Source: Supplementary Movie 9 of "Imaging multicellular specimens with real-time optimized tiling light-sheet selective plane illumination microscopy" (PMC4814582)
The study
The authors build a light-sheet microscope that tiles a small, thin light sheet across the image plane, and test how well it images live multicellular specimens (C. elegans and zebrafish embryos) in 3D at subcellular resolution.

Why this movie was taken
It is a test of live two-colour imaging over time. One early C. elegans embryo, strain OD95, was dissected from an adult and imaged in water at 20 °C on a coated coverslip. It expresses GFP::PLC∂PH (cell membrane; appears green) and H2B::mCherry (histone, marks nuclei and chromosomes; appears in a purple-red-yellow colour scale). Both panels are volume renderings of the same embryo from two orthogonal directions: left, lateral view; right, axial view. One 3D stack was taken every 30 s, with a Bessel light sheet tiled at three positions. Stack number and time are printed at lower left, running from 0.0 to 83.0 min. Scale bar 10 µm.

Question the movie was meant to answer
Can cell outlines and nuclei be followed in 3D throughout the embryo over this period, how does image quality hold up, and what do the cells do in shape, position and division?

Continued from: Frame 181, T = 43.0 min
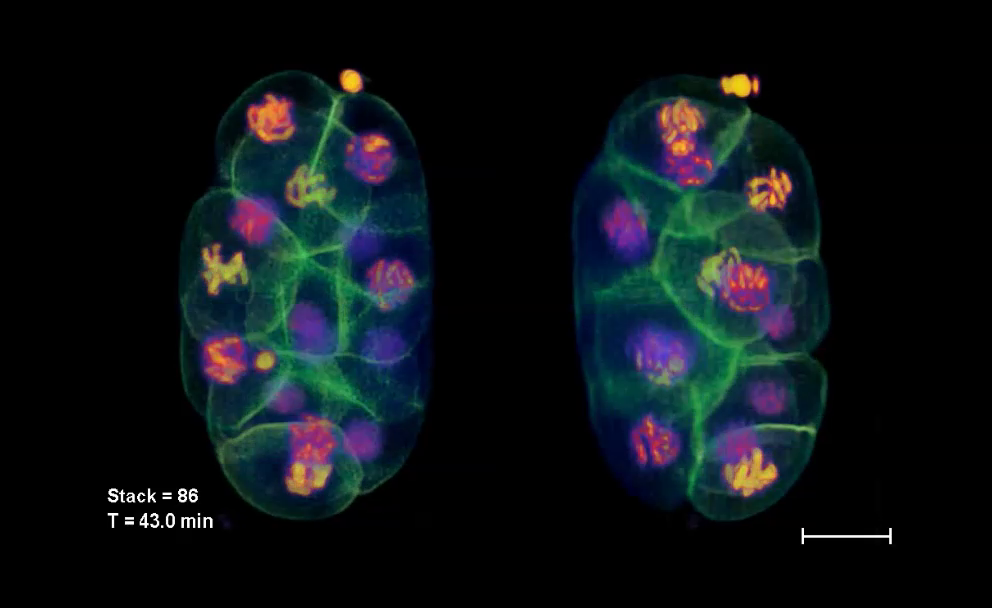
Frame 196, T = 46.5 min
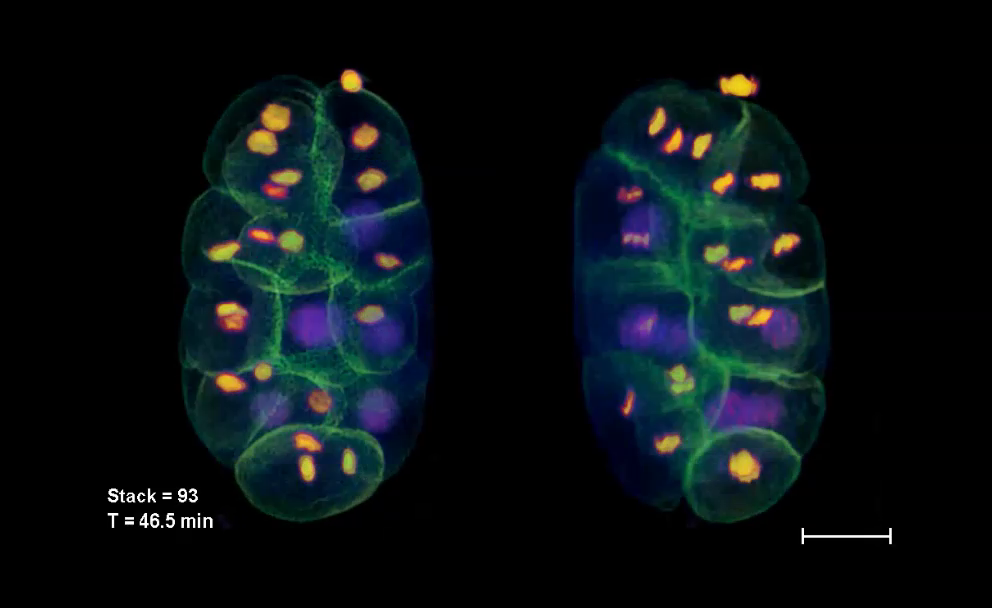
The eight AB cells divide in a second broad wave, and P3 now enters anaphase too, moving the fifteen-cell embryo toward twenty-four cells. AB chromosomes form plates between 44.0 and 45.0 min. Anaphase starts at about 45.0 min in the anterior-central cell whose chromosomes had already come free at 43.0, reaches several flanking cells by 45.5, and all AB plates have apparently split by 46.5. This roughly minute-scale spread supports a real timing difference between cells, beyond depth. Many AB sister sets separate to 6–7 µm largely along the long axis, and a partition appears between one mid-embryo pair; other furrows remain unresolved.

The posterior cell, probably P3, forms a plate by 44.5 min and has two sets about 5 µm apart at 46.5, separating across the embryo, without a clear furrow. Its cycle since P2's split is about 25 min, versus 17 for AB, so they coincide only because AB has divided once in between.

MS, E and C daughters stay in interphase. The polar body remains compact and undivided.

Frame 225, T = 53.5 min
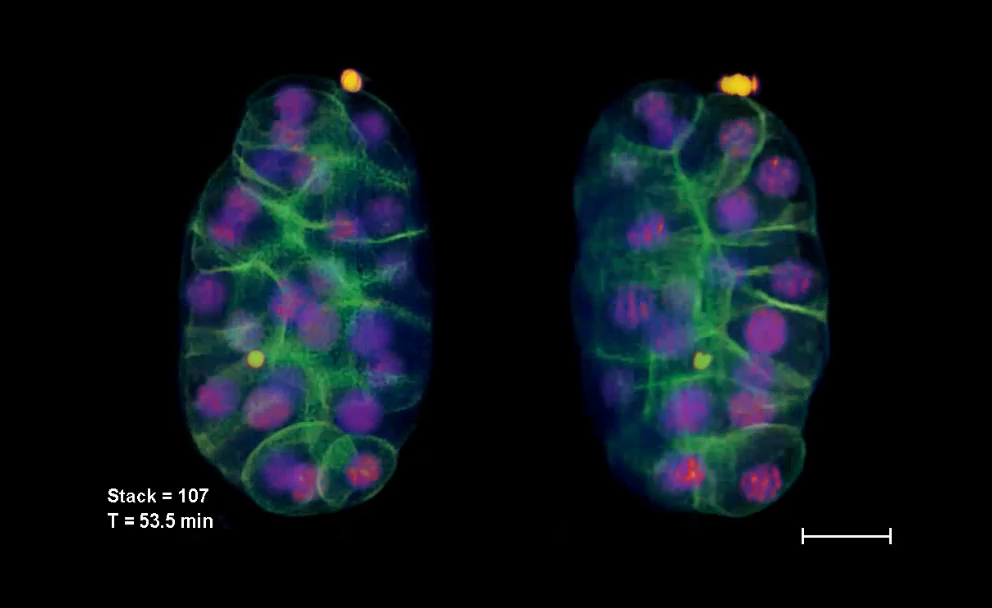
The embryo completes the combined AB and P3 divisions, reaching an expected twenty-four cells, then re-enters interphase. AB chromatin fades and loosens by 47.5 min and fills round, diffuse nuclei by 49.0 min, while new membranes partition many of the rounded cells. P3 cleaves by 47.5 min into a larger and a smaller cell, presumably D and P4, the germline founder. Their chromatin decondenses later and remains more speckled than most AB nuclei, consistent with the P lineage's slow exit; in other work P4 is also kept transcriptionally quiet by PIE-1.

From about 50 min nuclei enlarge, and by 53.5 min several show bright threads. One anterior-central nucleus had stayed in interphase through the AB wave, so it is probably an MS daughter entering prophase about 19 min after MS split. Grainy AB nuclei may be starting early condensation, though overlap in depth blurs this.

Mitotic bulges flatten and ruffled, broad membrane sheets return, again fitting relaxed cortical tension. Ingression of the E daughters cannot yet be identified.

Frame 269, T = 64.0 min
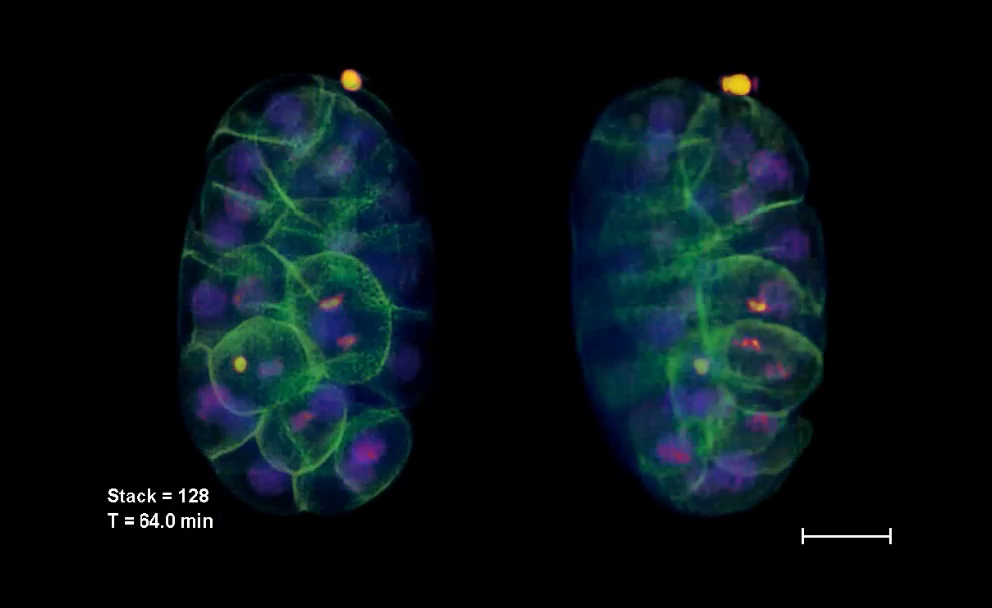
Two lineages now divide in sequence, MS then C, taking the expected count from twenty-four toward twenty-eight. Both presumptive MS daughters reach metaphase by 55.0 min, supporting the earlier identification. The anterior one splits by 55.5 min and the posterior by 56.5, about 21–22 min after MS, and their chromosome sets separate mainly along the long axis, one pair to about 6 µm.

The C daughters follow dorsally after a cycle of about 24 min. They round into large, smooth-edged cells, again fitting mitotic cortical tension. The posterior one leads, with threads at 58.5 min, a tight plate at 62.0 and a split by 62.5, when its sister is only finishing congression. The sister splits by 63.5. By 64.0 min the posterior cell has cleaved, while its sister has chromosome sets about 4.5 µm apart and no clear partition.

AB cells, D and P4 remain undivided, so the graininess at 53.5 min was not imminent AB division. H2B looks dimmer embryo-wide at 64.0 min itself, too sudden and uniform for decondensation and so probably an imaging effect. E daughters characteristically pause to ingress during this period, but that movement is unresolved here.

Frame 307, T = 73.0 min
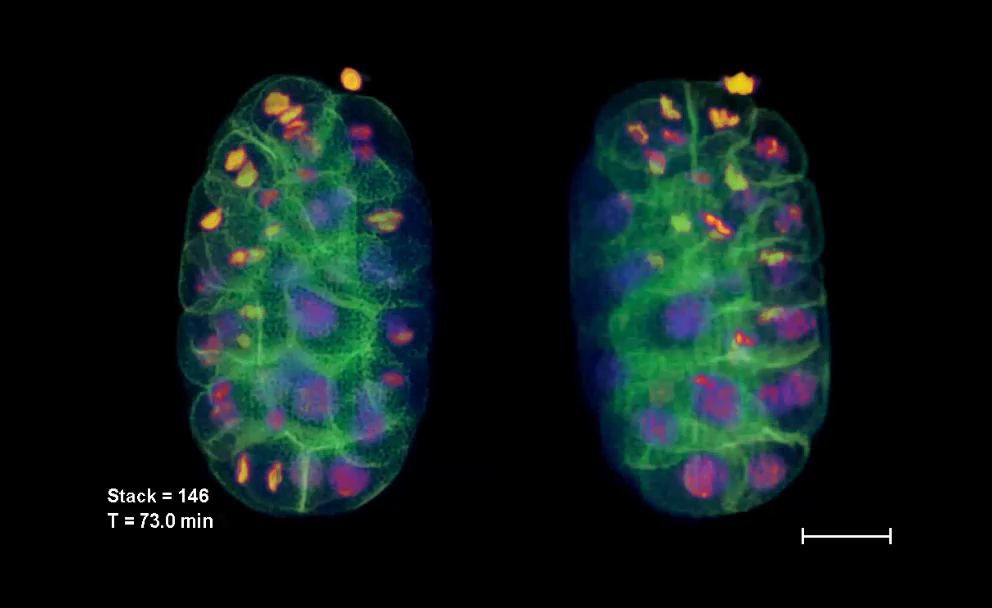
The AB lineage enters its next division wave, taking the embryo from an expected 28 cells toward 44. H2B brightness is back at 64.5 min, one stack after the dimming, which supports an imaging cause, and by 65.5 min the last C daughter's chromatin has rounded into nuclei. AB nuclei resolve threads at 67.0 min, and the leaders form plates by 69.0. At 71.5 min rosettes, plates and separating pairs coexist. At 73.0 many sets lie 2–4 µm apart, some already dimming, while others still look like single plates, so completed cleavages cannot be counted.

AB's cycle has stretched to about 26 min, from 15 and then 17, and synchrony has loosened to several minutes. Lengthening interphase, probably through slower replication and titration of maternal factors, gives lineages more time to diverge.

Two large, interphase nuclei lie deep in the middle-to-posterior embryo in both views, ringed by smaller dividing cells. They are probably Ea and Ep, delayed and internalised by gastrulation. The more anterior one shifts about 4 µm from the ventral half toward the embryo's centre by 67 min, consistent with ingression, though closure of neighbours over it is not resolved. Bulging mitotic cells scallop the embryo's surface.

The internal polar body shrinks, from about 1.5 µm across at 64 min to 1.1 µm by 73, while the external one keeps its size, suggesting slow digestion inside its host.

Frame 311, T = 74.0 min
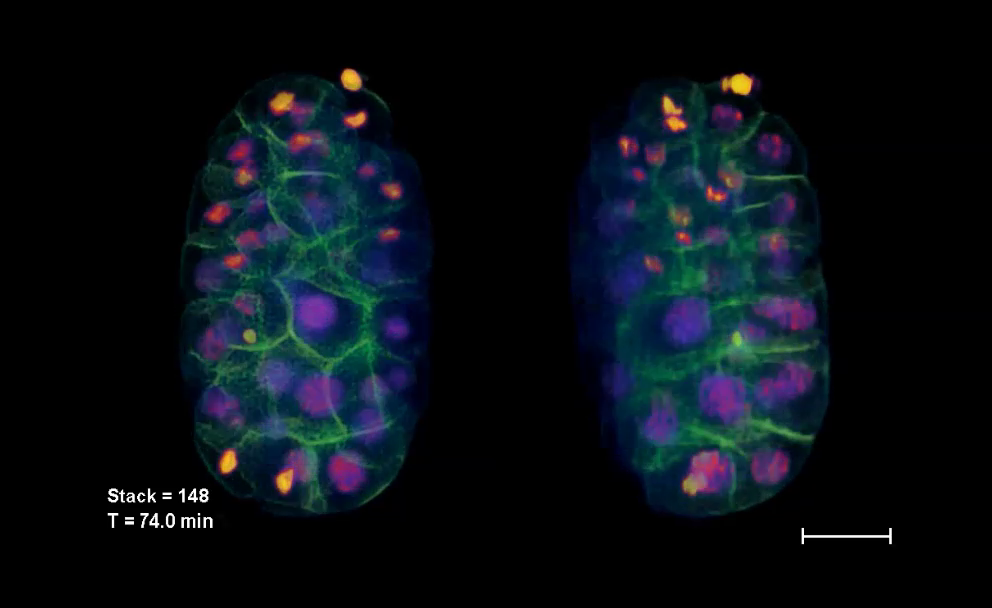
The AB wave passes from chromosome segregation into mitotic exit in many cells, while a few late dividers are still pulling their chromosomes apart. Along the flank and through the mid-embryo, compact chromatin dims and broadens within about a minute, fitting chromosome decondensation as Cdk1 activity falls. Straight membranes now separate some anterior chromatin pairs, though a complete count of 44 still cannot be verified.

The clearest late cell, at the posterior end, moves its sister sets from about 3.5 to 6 µm apart in the first 30 s, then to nearly 7 µm. This slowing fits late anaphase, when spindle elongation tails off. Its lineage is uncertain. On the opposite flank, a barely split plate reaches about 5 µm separation, running along the long axis.

The presumptive E nuclei stay large and uncondensed, supporting their delay. The deep cell's sharper outline mostly reflects an embryo-wide loss of membrane haze, probably an imaging effect. The internal polar body stays compact as neighbouring chromatin relaxes.

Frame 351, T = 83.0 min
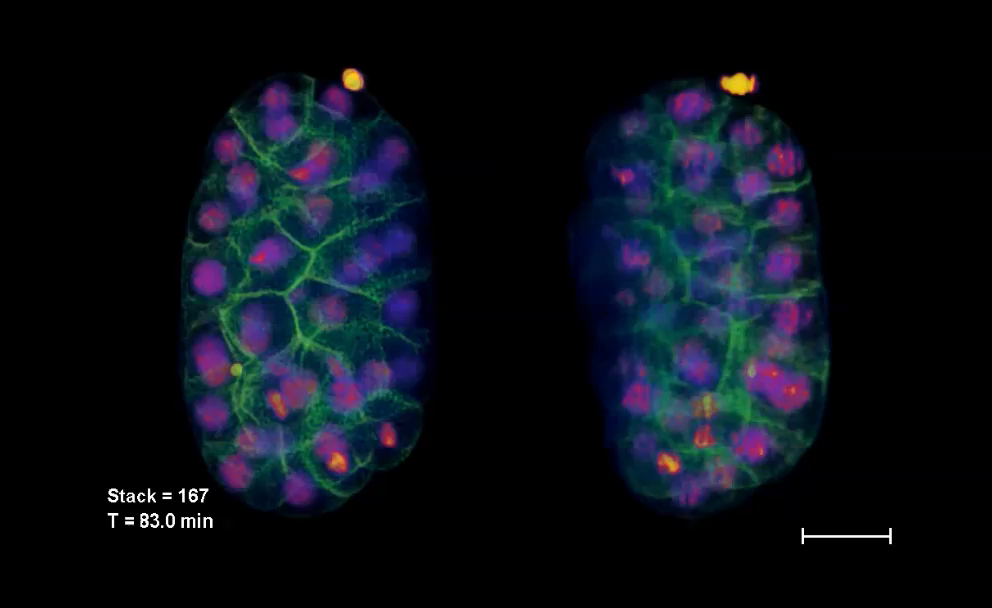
The two presumptive E daughters end their long interphase and divide inside the embryo, while the AB cells settle into interphase. In the more anterior E cell, chromatin turns grainy by 75.5 min, forms a plate by 77.0 and splits by 78.5. By 80.5 its sister sets lie about 7.5 µm apart with membrane between them. Its posterior neighbour follows about 3 min later, with a plate at 80.5, a split by 81.5 and sets 5 µm apart at 82.0. Both spindles lie across the long axis, consistent with the known left–right E divisions. Cycles of roughly 42 and 45 min since E split support the identification, as published E daughters take about 40–42 min against 22–24 for MS daughters (PMC4152275), though MS granddaughters remain possible. In other work, E daughters are the first cells to gain a G2 phase (PMC9641140) and ingress before dividing.

A posterior cell, probably D, splits by 82.0 min, about 36 min after P3 divided; by 83.0 its sets are about 6 µm apart beneath a surface notch, an apparent furrow. Bright chromatin bars more anteriorly suggest that MS granddaughters are also dividing. The internal polar body stays compact but remains about half its 62-min diameter, while the external one is unchanged, again suggesting digestion; it shifts about 4 µm posteriorly, probably carried by rearranging cells.

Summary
The embryo turns one asymmetric cleavage into lineages with separate clocks, sizes and positions. AB and P1 divide about two minutes apart, making four cells by 4.5 min. AB daughters then divide together at about 12.5–13 min, with a shared skew that begins left–right asymmetry. EMS splits at 16.5 min, and P2 unequally at 20.5 min. AB waves follow at about 28, 45–46.5 and 70–74 min, so cycles lengthen from 15 to 17 to 26 min and synchrony loosens. MS and E divide at 34.5 and 36 min, C at 39 and P3 at about 46; presumptive MS daughters follow at 55.5–56.5, C daughters at 62.5–63.5 and E daughters at 78.5–81.5 min. In each well-resolved division, chromatin condenses, congresses, separates and decondenses as cells round, furrow and spread again. Cortical tension and spindle positioning probably drive these shape changes inside the eggshell. By 83 min the embryo is compact and many-celled, with an expected count in the high forties.

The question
The movie answers it partly: clearly early, less so later. Membranes and individual chromosomes are resolved at 14.5 min, and at 34.0 min MS's plate and E's scattered chromosomes are distinct while AB nuclei rest. Mitotic stages remain readable to the end. By 53.5 min nuclei overlap in the projections, and by 83.0 min many outlines are incomplete, so counts and several identities rest on known lineage. Signal varies with depth and flickers between stacks: H2B drops briefly at 64.0 and again at 76.5–78 min, and membrane haze jumps at 73.0 min, recovering each time, so neither reads as bleaching or biology. Division continues in the expected order, arguing against severe phototoxicity, but no unilluminated control is shown. Cells round, furrow, spread and shift neighbours. One presumptive E nucleus moves about 4 µm toward the embryo's centre around 63–67 min, consistent with gastrulation, but full ingression was not resolved.

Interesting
First, membrane ruffles spread in interphase (20, 34 and 53.5 min) and retreat as AB cells enter mitosis. Cell-cycle control of actin may let cells grip neighbours between divisions. I am moderately confident in the pattern; mosaic membrane and F-actin labelling, with cell-cycle arrest, would test it.

Second, the internal polar body shrinks in steps, from about 1.8 µm across up to 62 min to 1.5 by 64 and about 1.1 by 73 min, while the external one stays near 2.2 µm. It may be digested after engulfment; in other work AB cells normally engulf the second polar body and break it down in a phagolysosome (PMC11581207). I am fairly confident of the inward movement and shrinkage, but less so of the host or cause, since depth also dims signal. Phagosome and lysosome markers and *ced-1* mutants would test this.

Third, presumptive E daughters take about 42–45 min to divide, against about 21–22 for MS daughters, although their mothers divided only 1.5 min apart. The delay may give gut cells time to ingress, yet *wee-1.1* mutants shorten it to 32 min and still gastrulate and survive (PMC4152275), so the full delay is not strictly needed. Timing is fairly secure, identity less so; automated lineage tracing would test identity, and measuring ingression timing in *wee-1.1* mutants would test whether the delay adds safety margin.

